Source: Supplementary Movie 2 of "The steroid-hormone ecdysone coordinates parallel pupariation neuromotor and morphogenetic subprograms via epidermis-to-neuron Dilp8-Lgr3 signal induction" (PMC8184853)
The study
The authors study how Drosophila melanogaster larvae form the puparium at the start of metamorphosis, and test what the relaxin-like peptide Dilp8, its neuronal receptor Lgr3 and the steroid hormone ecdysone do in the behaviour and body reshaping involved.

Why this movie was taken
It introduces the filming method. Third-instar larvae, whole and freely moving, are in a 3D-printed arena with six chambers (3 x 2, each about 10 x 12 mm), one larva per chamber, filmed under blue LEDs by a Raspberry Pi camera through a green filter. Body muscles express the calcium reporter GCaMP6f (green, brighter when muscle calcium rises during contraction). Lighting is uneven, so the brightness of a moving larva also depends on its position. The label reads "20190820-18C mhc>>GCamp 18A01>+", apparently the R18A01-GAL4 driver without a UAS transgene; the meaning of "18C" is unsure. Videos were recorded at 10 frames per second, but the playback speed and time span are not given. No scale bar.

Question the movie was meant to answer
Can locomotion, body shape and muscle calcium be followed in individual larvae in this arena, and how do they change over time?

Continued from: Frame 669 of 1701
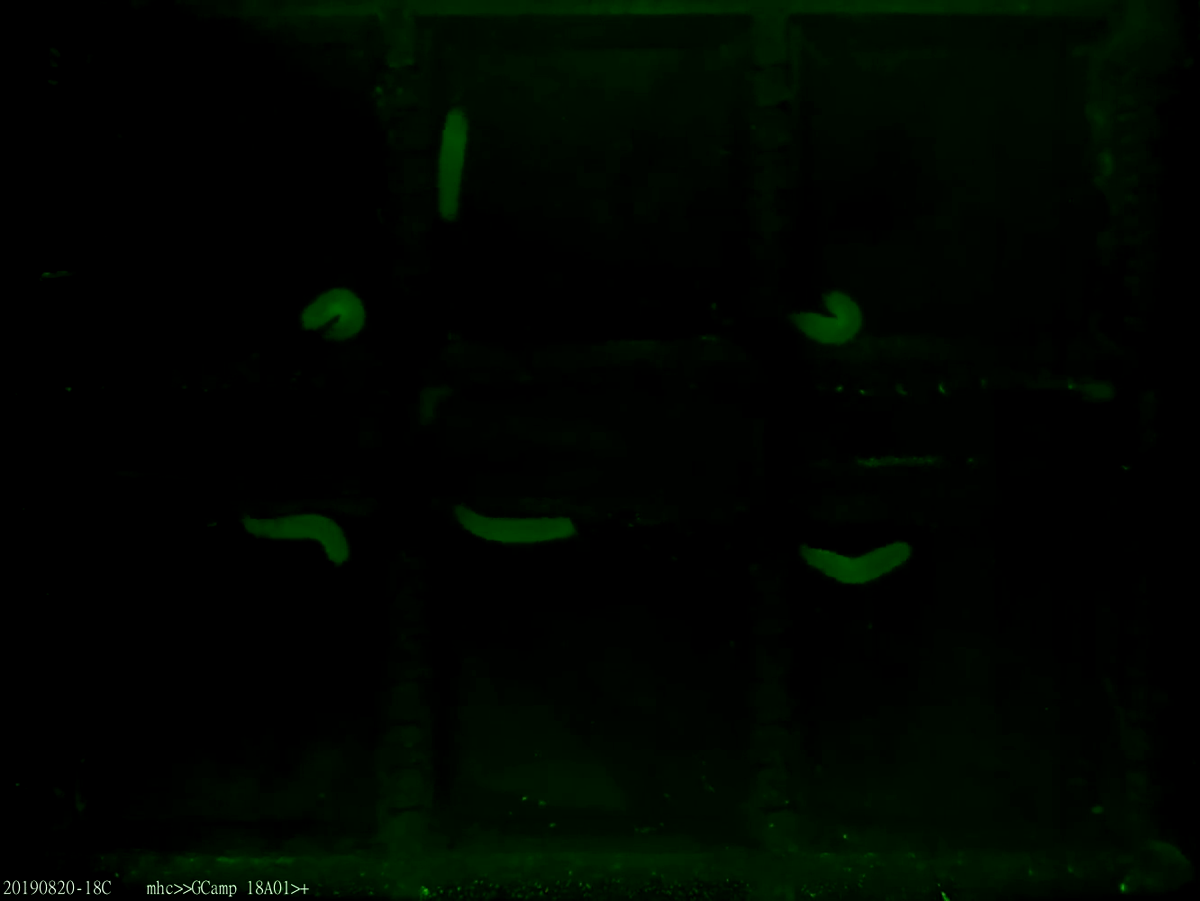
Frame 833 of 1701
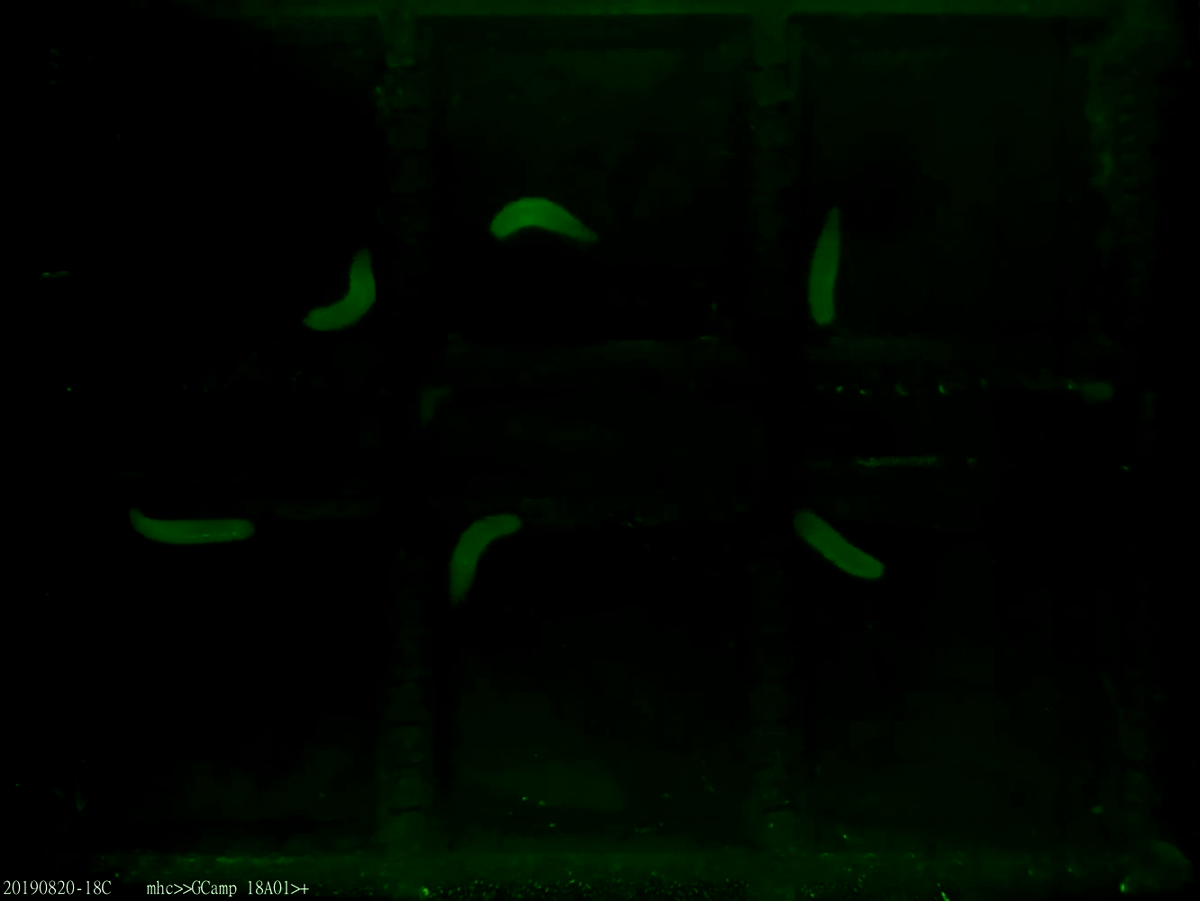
Both larvae left curled now re-extend, confirming that their folds were steering postures and not pupariation. The upper-right larva unfolds, swings its tapered head away from its edge and straightens along the new heading. The upper-left one opens partway, then sends a GCaMP6f band from the bend to its rear, which moves back by a fifth of a body length while the head is still bent. Only then does it straighten and bend its head one way at the partition and then the other, probably comparing routes by casting.

The upper-middle larva backs up at almost the same moment: a band runs from front to rear, the rear shifts a quarter of a body length, and the front shortens and folds away from the partition. Both retreats therefore use reversed waves. The lower-left larva casts to both sides, then crawls about a body length along its edge. The lower-middle larva alternates head bends before turning away from its edge, while the lower-right larva keeps its head at the side wall as its rear shifts a little, suggesting an obstructed advance.

In the lower-left larva, rear-to-head GCaMP6f bands accompany the run, although bright specks there are probably surface glints.

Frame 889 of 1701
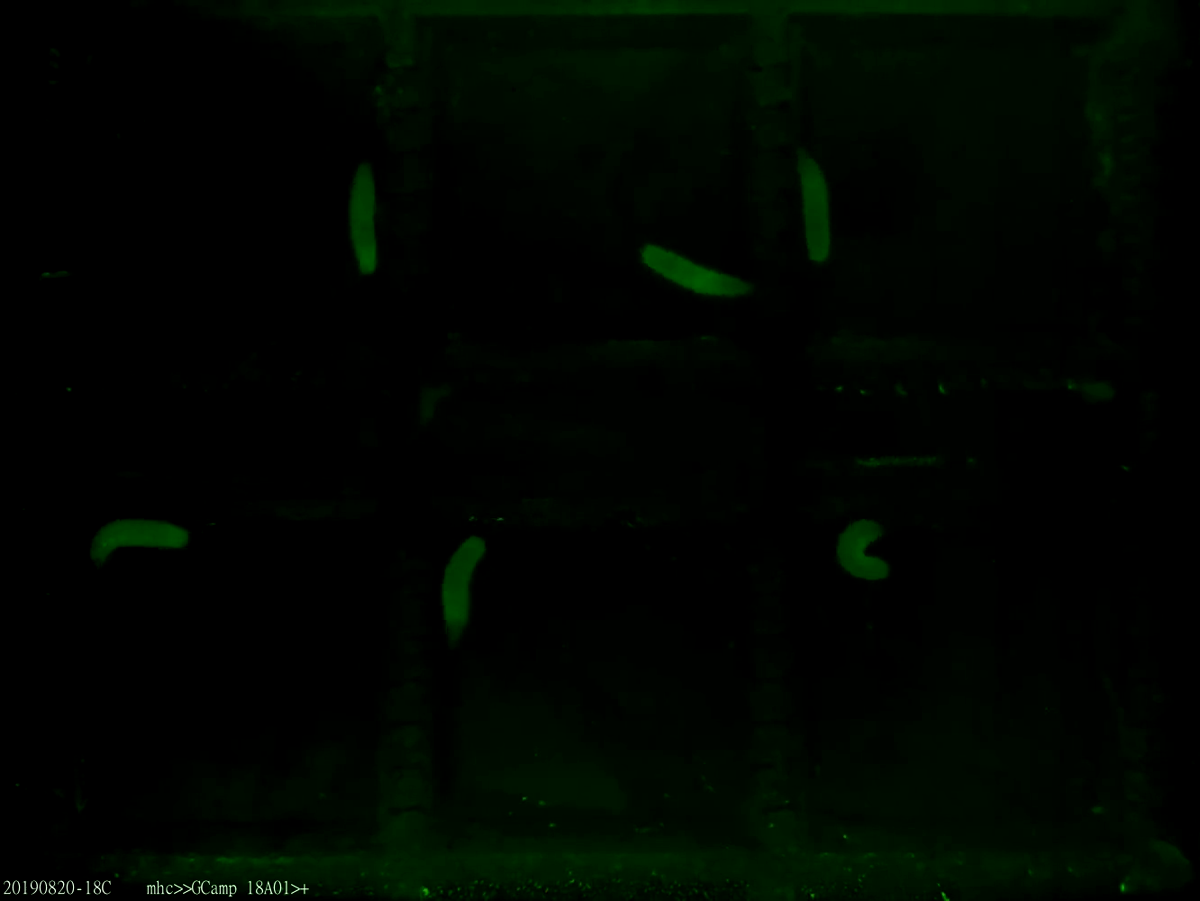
Most larvae now turn new headings into forward crawling, while the lower-right one abandons its blocked route. It pulls its front off the side wall and folds it back over a nearly stationary rear, holding a tight C to the end. The tapered free end confirms that the head had been at the wall, and touch probably triggered the turn through sustained one-sided contraction.

The upper-middle larva straightens and runs more than a body length until its head reaches the opposite partition. The upper-left larva's rear follows its head out of the bend and along the partition, while the lower-middle larva draws away from its edge by a smaller distance. The upper-right and lower-left larvae advance about half a body length, then bend their heads.

The upper-middle run gives the clearest calcium record so far: every 9 frames a brighter GCaMP6f band starts at the rear and travels to the head, and each one carries the body forward by roughly a fifth of its length. The upper-left larva does the same at a slower rhythm, about every 15 frames. Larvae thus crawl at different speeds by spacing their waves. All remain wandering larvae.

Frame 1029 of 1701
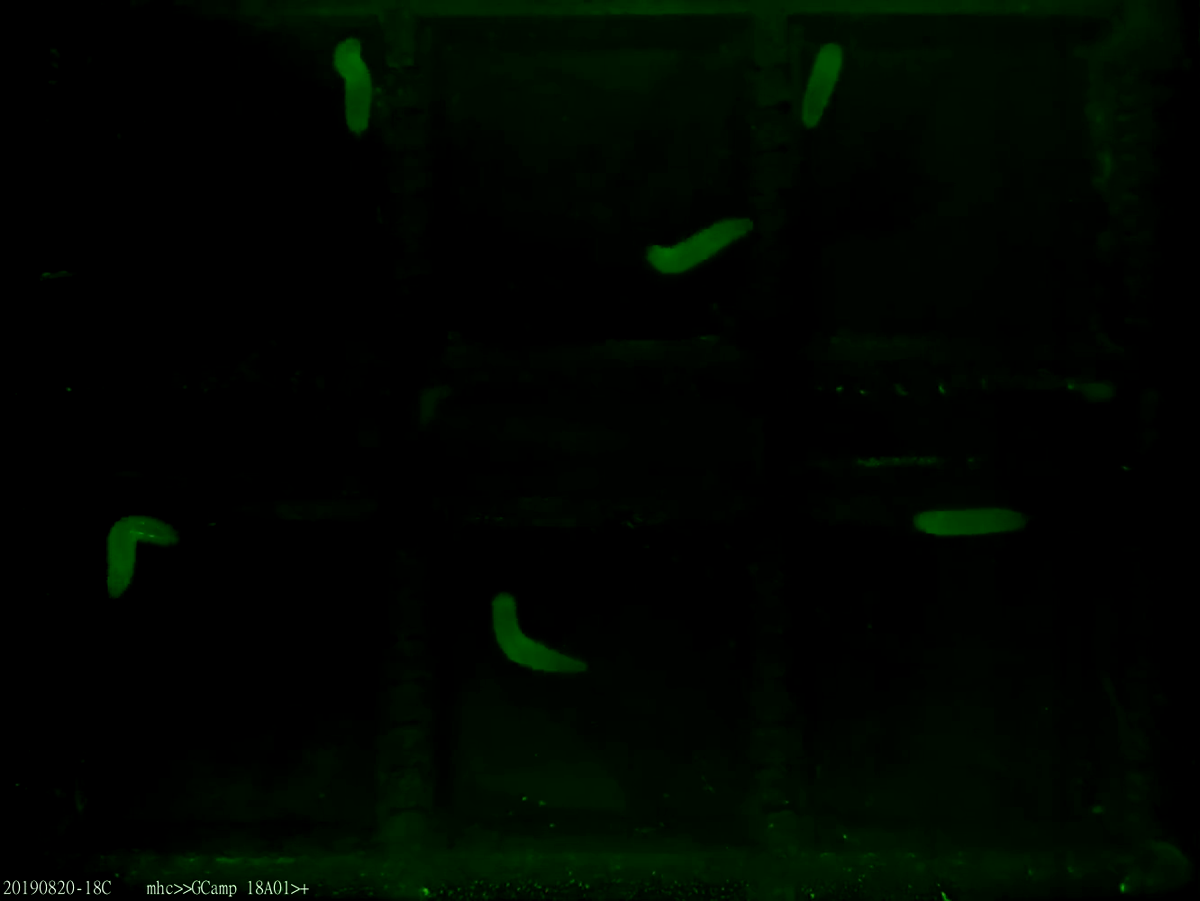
Wandering continues, and the upper-middle larva again retreats before choosing a route. It bends its head along the partition, then draws its rear back by about 0.3 body length while two GCaMP6f bands run from front to rear, hooks its front sharply aside and re-extends on the new heading. Motor circuits have switched from reversed waves to one-sided drive.

The lower-right larva opens its tight C front first and crawls away along the edge, so that fold too was steering. The upper-left and upper-right larvae each run more than a body length to their far edges. There one bends its front aside and the other pulls back to a shorter, thicker form, probably in response to touch. The lower-left larva casts over a slowly advancing rear, while the lower-middle one curls, reopens and redirects.

In the three runners, GCaMP6f bands travel from rear to head, about every 15 frames in the upper two and somewhat slower in the lower-right one. The same animals' uneven light cannot produce such moving bands. No shortening yet persists long enough to suggest pupariation.

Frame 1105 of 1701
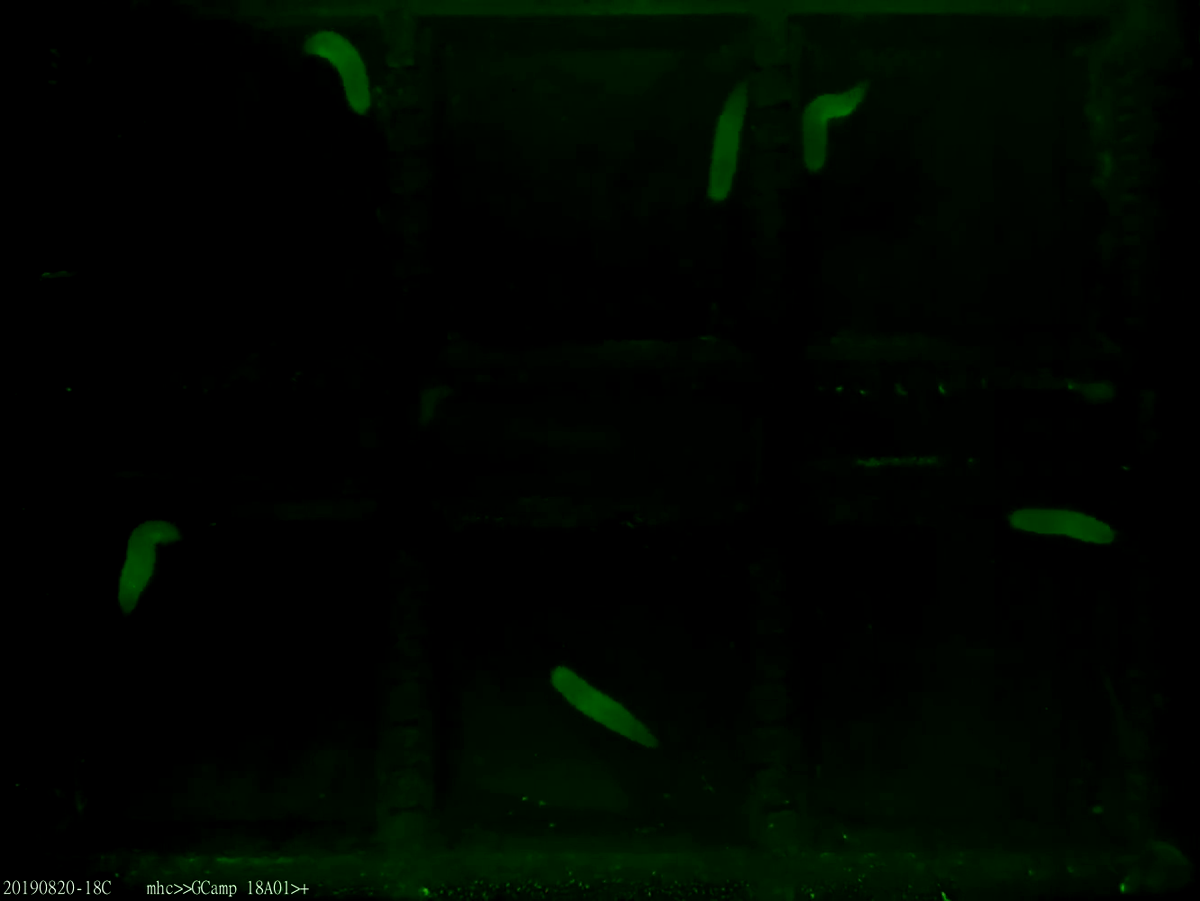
Wandering continues, and the upper-right larva, left short and thick at its far edge, now stretches back out, so that shortening was a reversible response and not pupariation. Its rear moves backward first while its front stays near the edge, then the whole body draws away, shifting the rear by about a third of a body length. Two GCaMP6f bands run from front to rear as it backs up, so reversed waves drive the move. Its head bends toward the partition, straightens and swings the other way, a retreat followed by casting.

The upper-middle larva's head reaches the partition and hooks aside; its trunk follows until it lies along the wall, and it then runs on beside it, the rear covering about a body length in all. The lower-left larva sweeps its head into a tight C over a stationary rear, then reopens almost to its starting posture, suggesting a rejected turn. The upper-left larva casts with little rear advance. The lower-middle and lower-right larvae crawl forward by most of a body length.

In those two crawlers GCaMP6f bands pass from rear to head about every 17–19 frames, slower than the upper-middle larva's fastest runs.

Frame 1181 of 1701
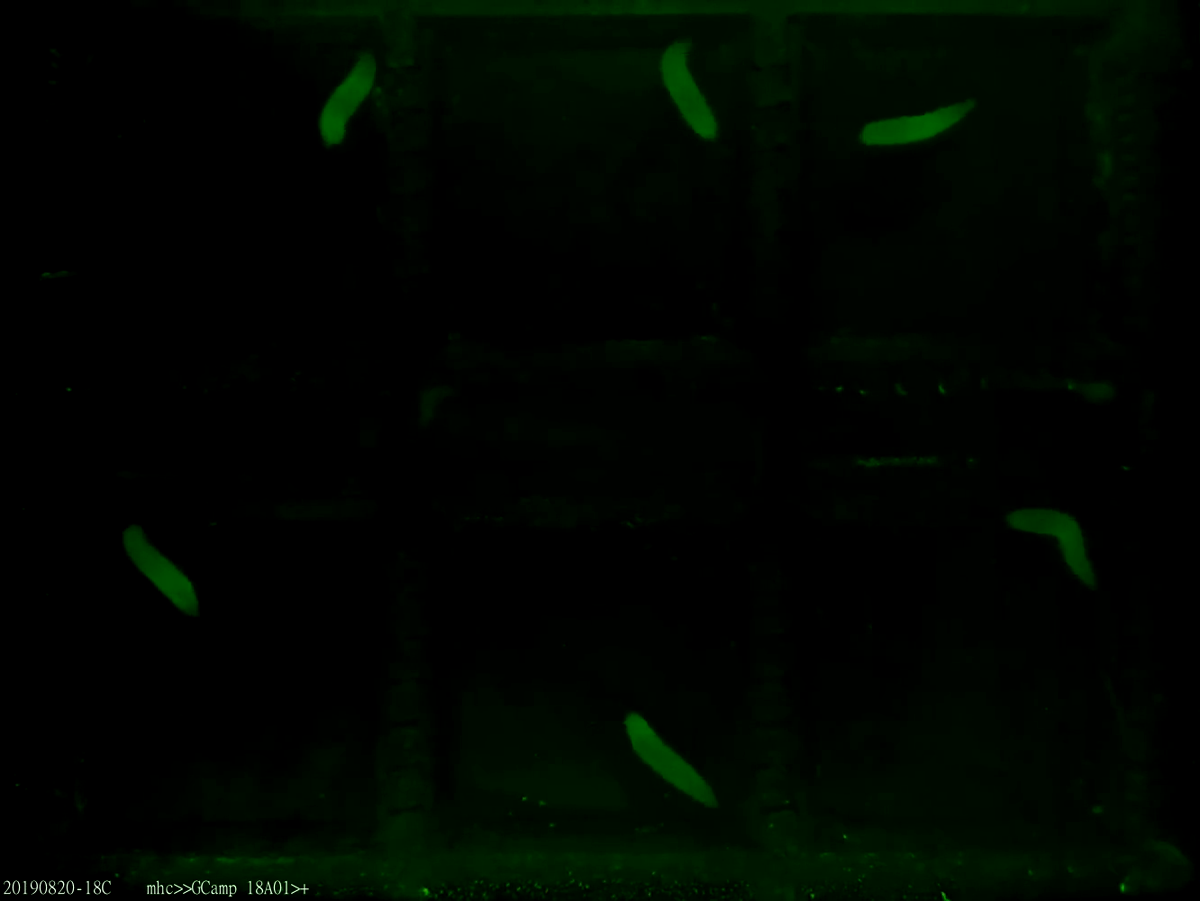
The wandering larvae keep selecting headings before committing to a crawl. The upper-right larva casts its tapered head to the opposite side over a planted rear, settles on a heading between the two, and straightens. Its rear then follows by over half a body length as GCaMP6f bands run from rear to head about every 14 frames, a change from one-sided drive to forward waves.

The upper-left larva instead backs out of its corner. A band passes from its bent front to its rear, its head swings across and stretches along the partition, and after another short bend a second clear band runs rearward; the rear shifts back by about a third of a body length in all. Casting and retreat here alternate.

The upper-middle larva turns its head off the partition, draws its trunk through the bend and advances until its head bends at the far edge. The lower-right larva shortens beside the side wall, pauses, then bends along it over a nearly fixed rear, as expected if touch redirects it. The lower-middle larva combines head swings with forward progress.

The lower-left larva's tapered head coils in beside its rear and sweeps right round to a new heading. The coil's reversal again argues against pupariation.

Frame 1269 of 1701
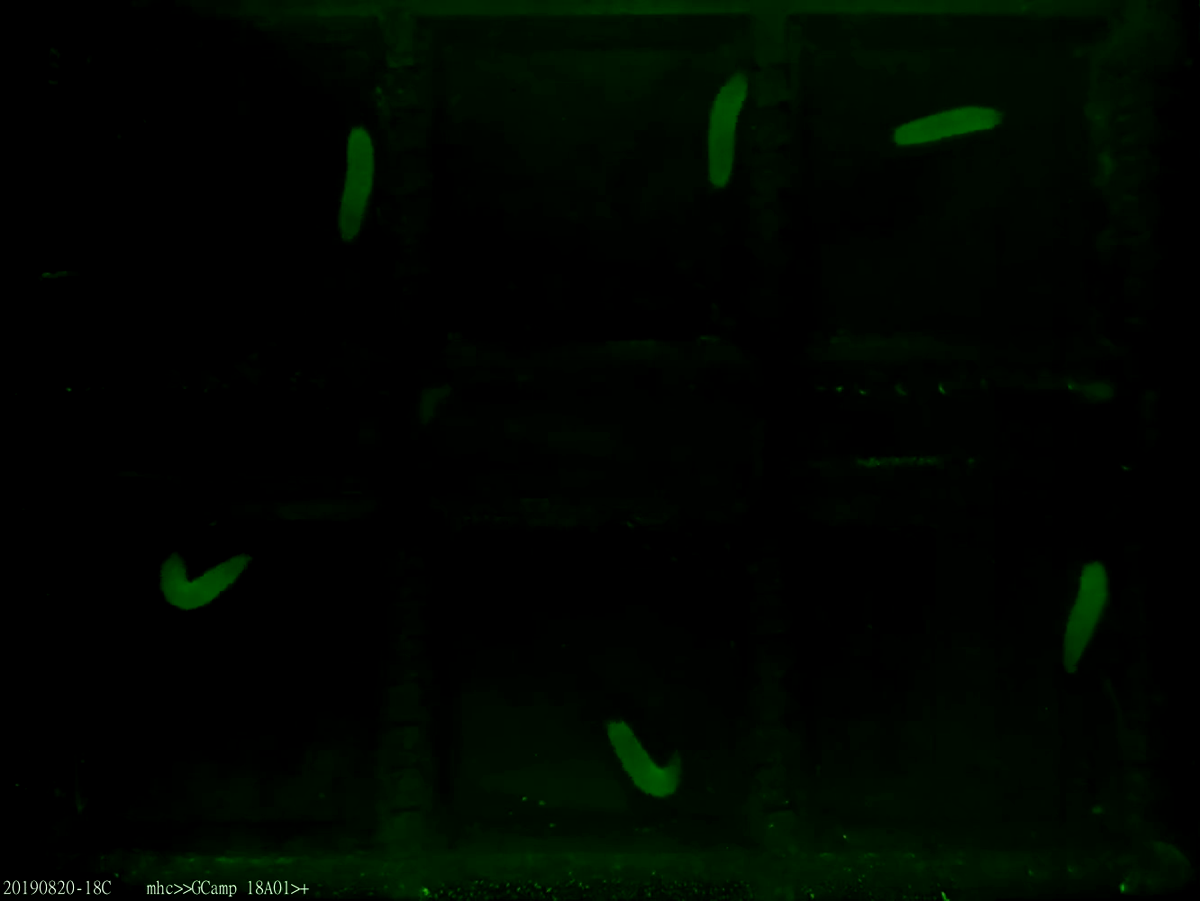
Wandering continues, and the larvae complete turns before committing to new headings. The upper-left larva folds its front fully back into a hairpin, then draws its rear through the bend and crawls off along the partition almost opposite to its former heading, so one-sided contraction gives way to forward waves, seen as a rear-to-head GCaMP6f band.

The upper-middle larva hooks its head to both sides at the far edge and straightens as its rear retreats by roughly a quarter of a body length, while two bands run from front to rear; it then swings its head toward the partition. The lower-right larva runs along the side wall, shortens and turns off it, probably through touch. The upper-right and lower-middle larvae cast over planted rears. The upper-right one then advances, but the lower-middle one bends its front and sends a strong band from the bend to its rear, which slides back by nearly a fifth of a body length. Reversed waves can thus start behind a bent front.

The lower-left larva's tapered end leads its bends while the other end slowly follows, as expected of the head. Every shortening still reverses.

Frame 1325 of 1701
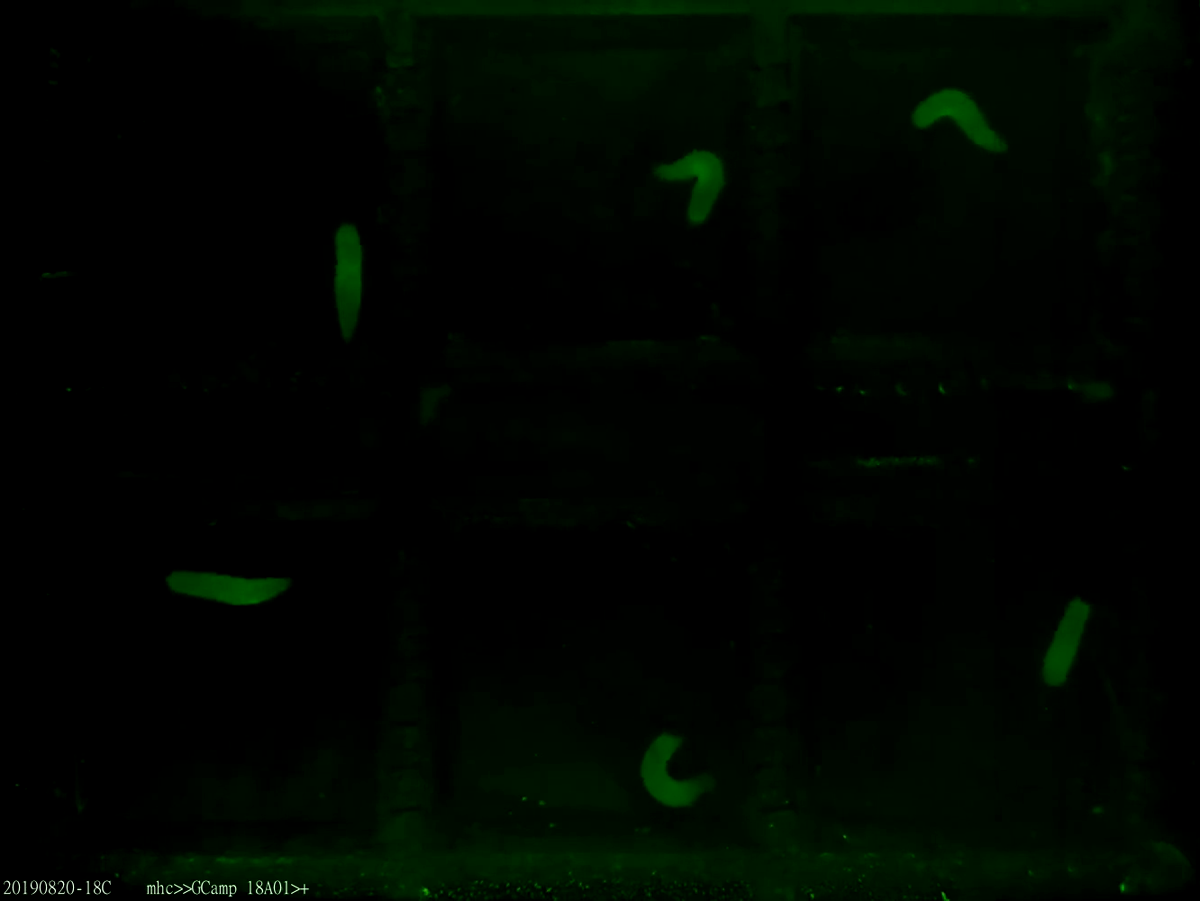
Wandering continues, and the upper-middle larva repeats its retreat-then-turn sequence. It draws away from the far edge, its rear moving back by over a third of a body length while the trunk stays nearly straight and two GCaMP6f bands pass from front to rear. Its tapered head then folds sharply aside over an almost stationary rear and stretches out. Reversed contraction waves have given way to one-sided drive.

The upper-left larva commits to its new heading, crawling nearly a body length along the partition while alternately lengthening and shortening. Its GCaMP6f bands travel the other way, from rear to head, about every 14 frames, so the same muscles carry waves in opposite directions for crawling and retreat.

The lower-left larva opens its fold and casts to both sides; the upper-right one bends its front while its rear advances by about a third of a body length. The lower-middle larva tightens its bend into a C, its rear swinging round. The lower-right larva advances, then retracts its front over a nearly fixed rear. That shortening is too recent to suggest pupariation.

